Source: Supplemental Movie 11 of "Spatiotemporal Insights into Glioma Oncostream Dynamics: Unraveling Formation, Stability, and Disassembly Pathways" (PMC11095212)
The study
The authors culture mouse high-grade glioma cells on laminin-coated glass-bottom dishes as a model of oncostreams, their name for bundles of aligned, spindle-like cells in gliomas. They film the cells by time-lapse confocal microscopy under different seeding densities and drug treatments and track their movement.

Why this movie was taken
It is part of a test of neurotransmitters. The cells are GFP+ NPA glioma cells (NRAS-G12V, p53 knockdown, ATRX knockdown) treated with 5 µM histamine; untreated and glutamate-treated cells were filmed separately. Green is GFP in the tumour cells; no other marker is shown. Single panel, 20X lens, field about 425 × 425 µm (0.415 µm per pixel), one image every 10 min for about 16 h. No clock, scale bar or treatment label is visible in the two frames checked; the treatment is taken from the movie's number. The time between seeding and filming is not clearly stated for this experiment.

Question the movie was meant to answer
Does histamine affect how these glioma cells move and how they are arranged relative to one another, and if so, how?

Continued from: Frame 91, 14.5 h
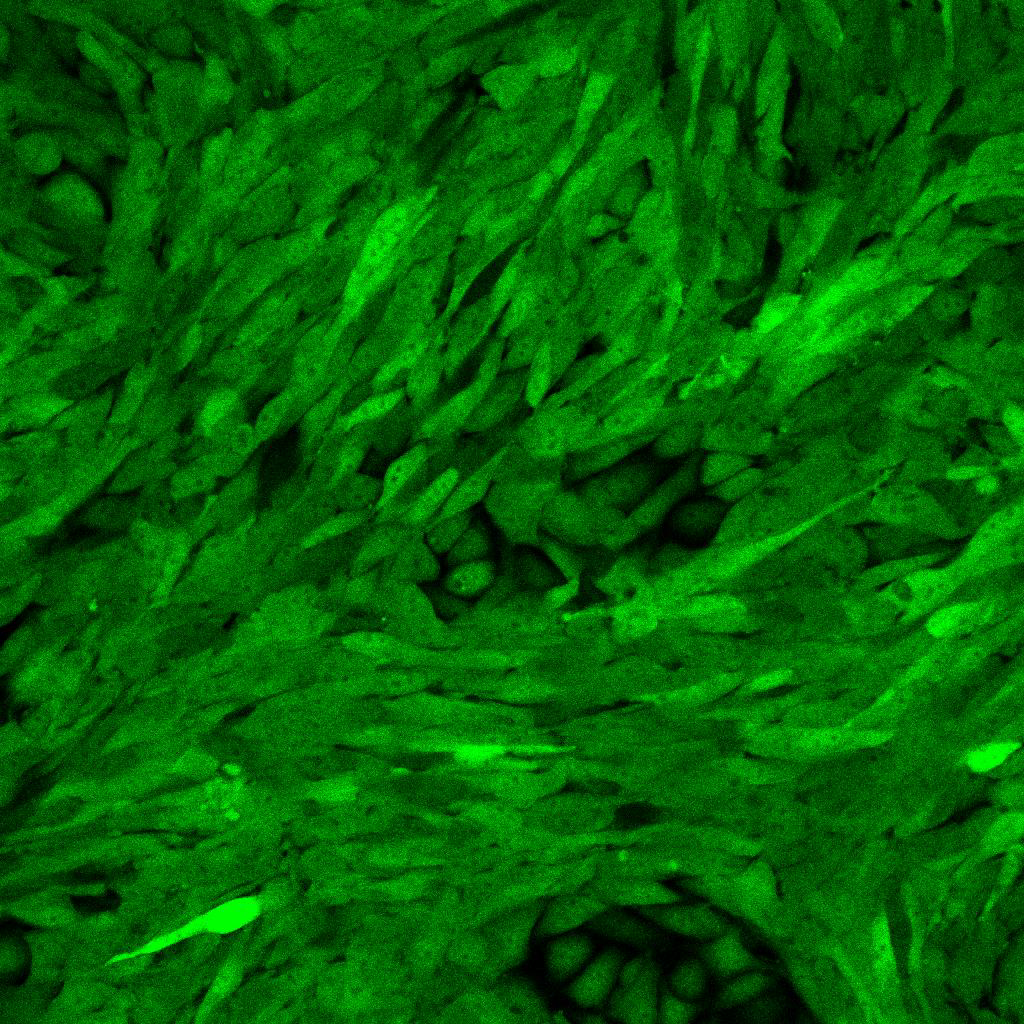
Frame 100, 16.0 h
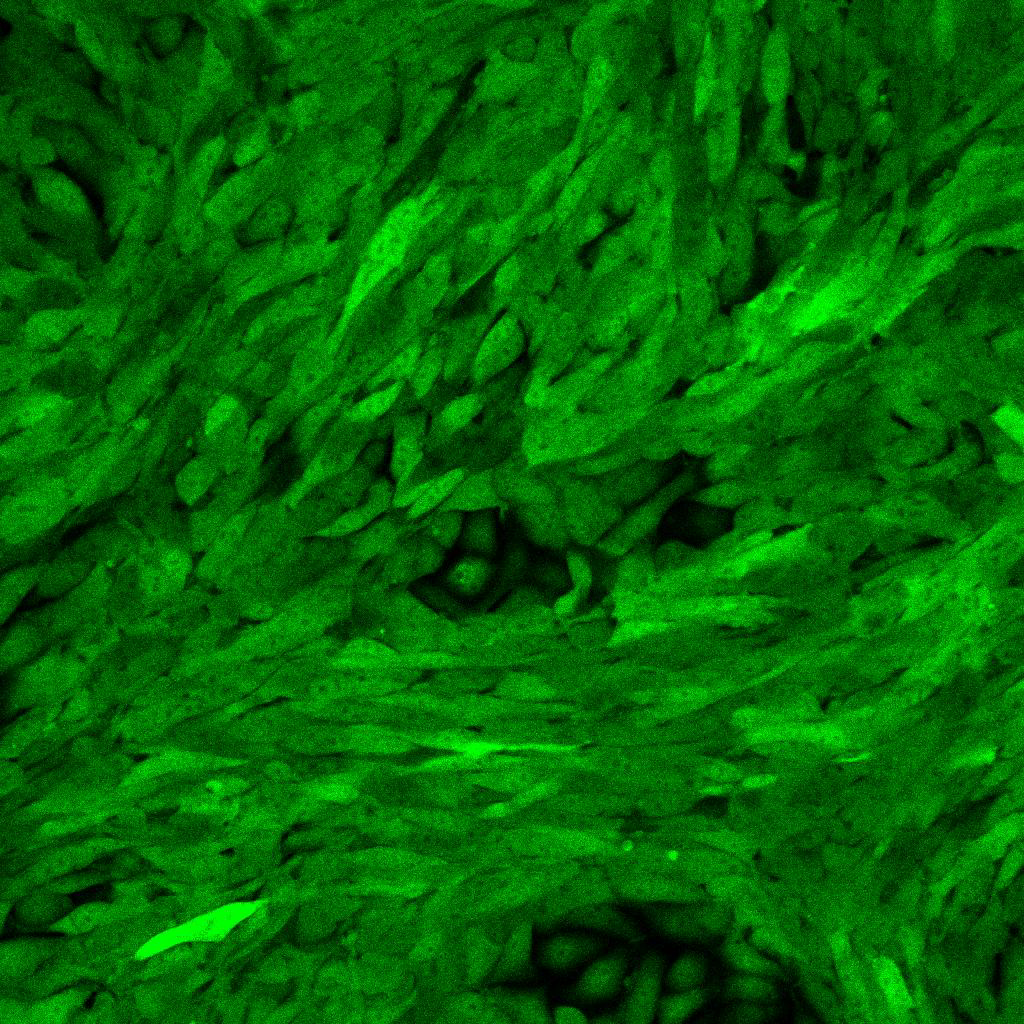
The glioma sheet ends the movie with two protrusions undone and its domains intact. Below the loose region, the cell with the thin process withdraws that tip by about 40 µm by 15.2 h, fastest before 15.0 h, and thickens into a blunt, brighter body. Actomyosin pulling on a tip that lost its grip would do this, so the anchorage suggested at 14.5 h was temporary.

The bright spindle below the band pulls in its rear by about 10–12 µm, mostly by 14.9 h, while its front barely moves, a delayed and incomplete haul after the earlier extension. The band's bead cluster loses its crisp beads by 14.9 h and softens into a few larger bodies, one of which is still visible at 15.7 h. Debris is therefore cleared from the packed band only slowly, through engulfment or loss from focus.

The ring-like body persists in the loose region, again arguing against a quickly dying cell.

Across 16 h the band keeps its alignment despite cell turnover and changing shapes, so histamine does not visibly dismantle it. Whether it alters speed or directional coherence needs comparison with untreated cultures.

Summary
These NPA glioma cells form a crowded sheet on laminin in which neighbours share an orientation while each cell moves, divides or dies on its own schedule. At 0.0 h an oncostream-like band of spindle cells already crosses the lower half, next to an oblique domain. The band persists through 3.2, 7.1 and 10.2 h to 16.0 h, and by then elongated cells also occupy much of the formerly polygonal area below it. Polygonal cells remain mainly in pockets.

Single cells extend, retract and haul themselves forward, probably by actin protrusion and myosin contraction. One strongly expressing cell travels about 45 µm between 2.3 and 3.2 h. Inside the band, motion runs both ways: averaged over 4 h, about 31% of it drifts one way along the band faster than 1.5 µm/h and 31% the other, with almost no net flow. Regions of similar drift extend farther along the band than across it, where they lose correlation within about 17 µm, or one to two cell widths.

Probable divisions, marked by chromosome-like bars that exclude GFP, occur in the band at 5.2–5.3 h, above it at 7.4–7.8 h and in the oblique domain at 12.1–12.3 h; one daughter re-spreads by 8.6 h. Apoptotic-looking fragmentation occurs at 2.9–3.2, 6.9–7.1 and 9.9–10.2 h. Neighbours fill some vacated sites, so the pattern outlasts individual cells.

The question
This movie gives no sign that histamine blocks movement, division or alignment, and it cannot show a positive effect. Local alignment (0 none, 1 perfect) rises from 0.38 to 0.43 here, but also from 0.44 to 0.51 in an untreated culture of the same study (Supplemental Movie 8) and from 0.48 to 0.51 under glutamate. The rise therefore does not need histamine; in other glioma cultures order also tends to increase with time (PMC12247727).

Typical cell-scale speed is about 4.2 µm/h here, 5.1 untreated and 7.5 with glutamate, assuming equal frame intervals. It slows here from 4.7 to 3.5 µm/h, and more mildly in the others. Histamine thus does not visibly speed these cells, although activating the H3 receptor increases migration of human U87MG glioma cells (PMC4627295). Each condition is one field with different starting order and crowding, and there is no pre-treatment period, so a modest slowing by histamine cannot be excluded. Replicate, density-matched movies with single-cell tracking would be needed.

The two-way motion matches the "stream" pattern described for oncostreams (PMC9232499), so under histamine the band has not turned into a one-way flock.

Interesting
1. Loose pockets with rounded cells persist where differently oriented domains meet (7.1–16.0 h), and some deaths occur there. They may be orientation defects: in other glioma cultures, caspase-3 signal is about 30% higher, and cell density lower, at −1/2 defects (PMC12247727, a preprint). Confidence is moderate for the location and low for the mechanism, since deaths also occur inside the band. Map defects against death, density and traction forces.

2. Some cells carry large, dark, round inclusions (3.2, 7.1 and 10.2 h), and one such cell migrates by 11.6 h. These could be macropinosomes, plausible with active RAS (PMC5436231), or engulfed neighbours. Confidence is moderate that they are vacuole-like and low on origin. Test with dextran uptake, membrane and lysosome dyes, and two-colour cell mixing.

3. Motility is very uneven: the bright spindle below the band, probably one cell throughout, ends within about 15 µm of its start while another crosses 45 µm in an hour. Adhesion, crowding or GFP-linked stress might explain this. Confidence is moderate. Track sparsely labelled cells with adhesion and myosin reporters.

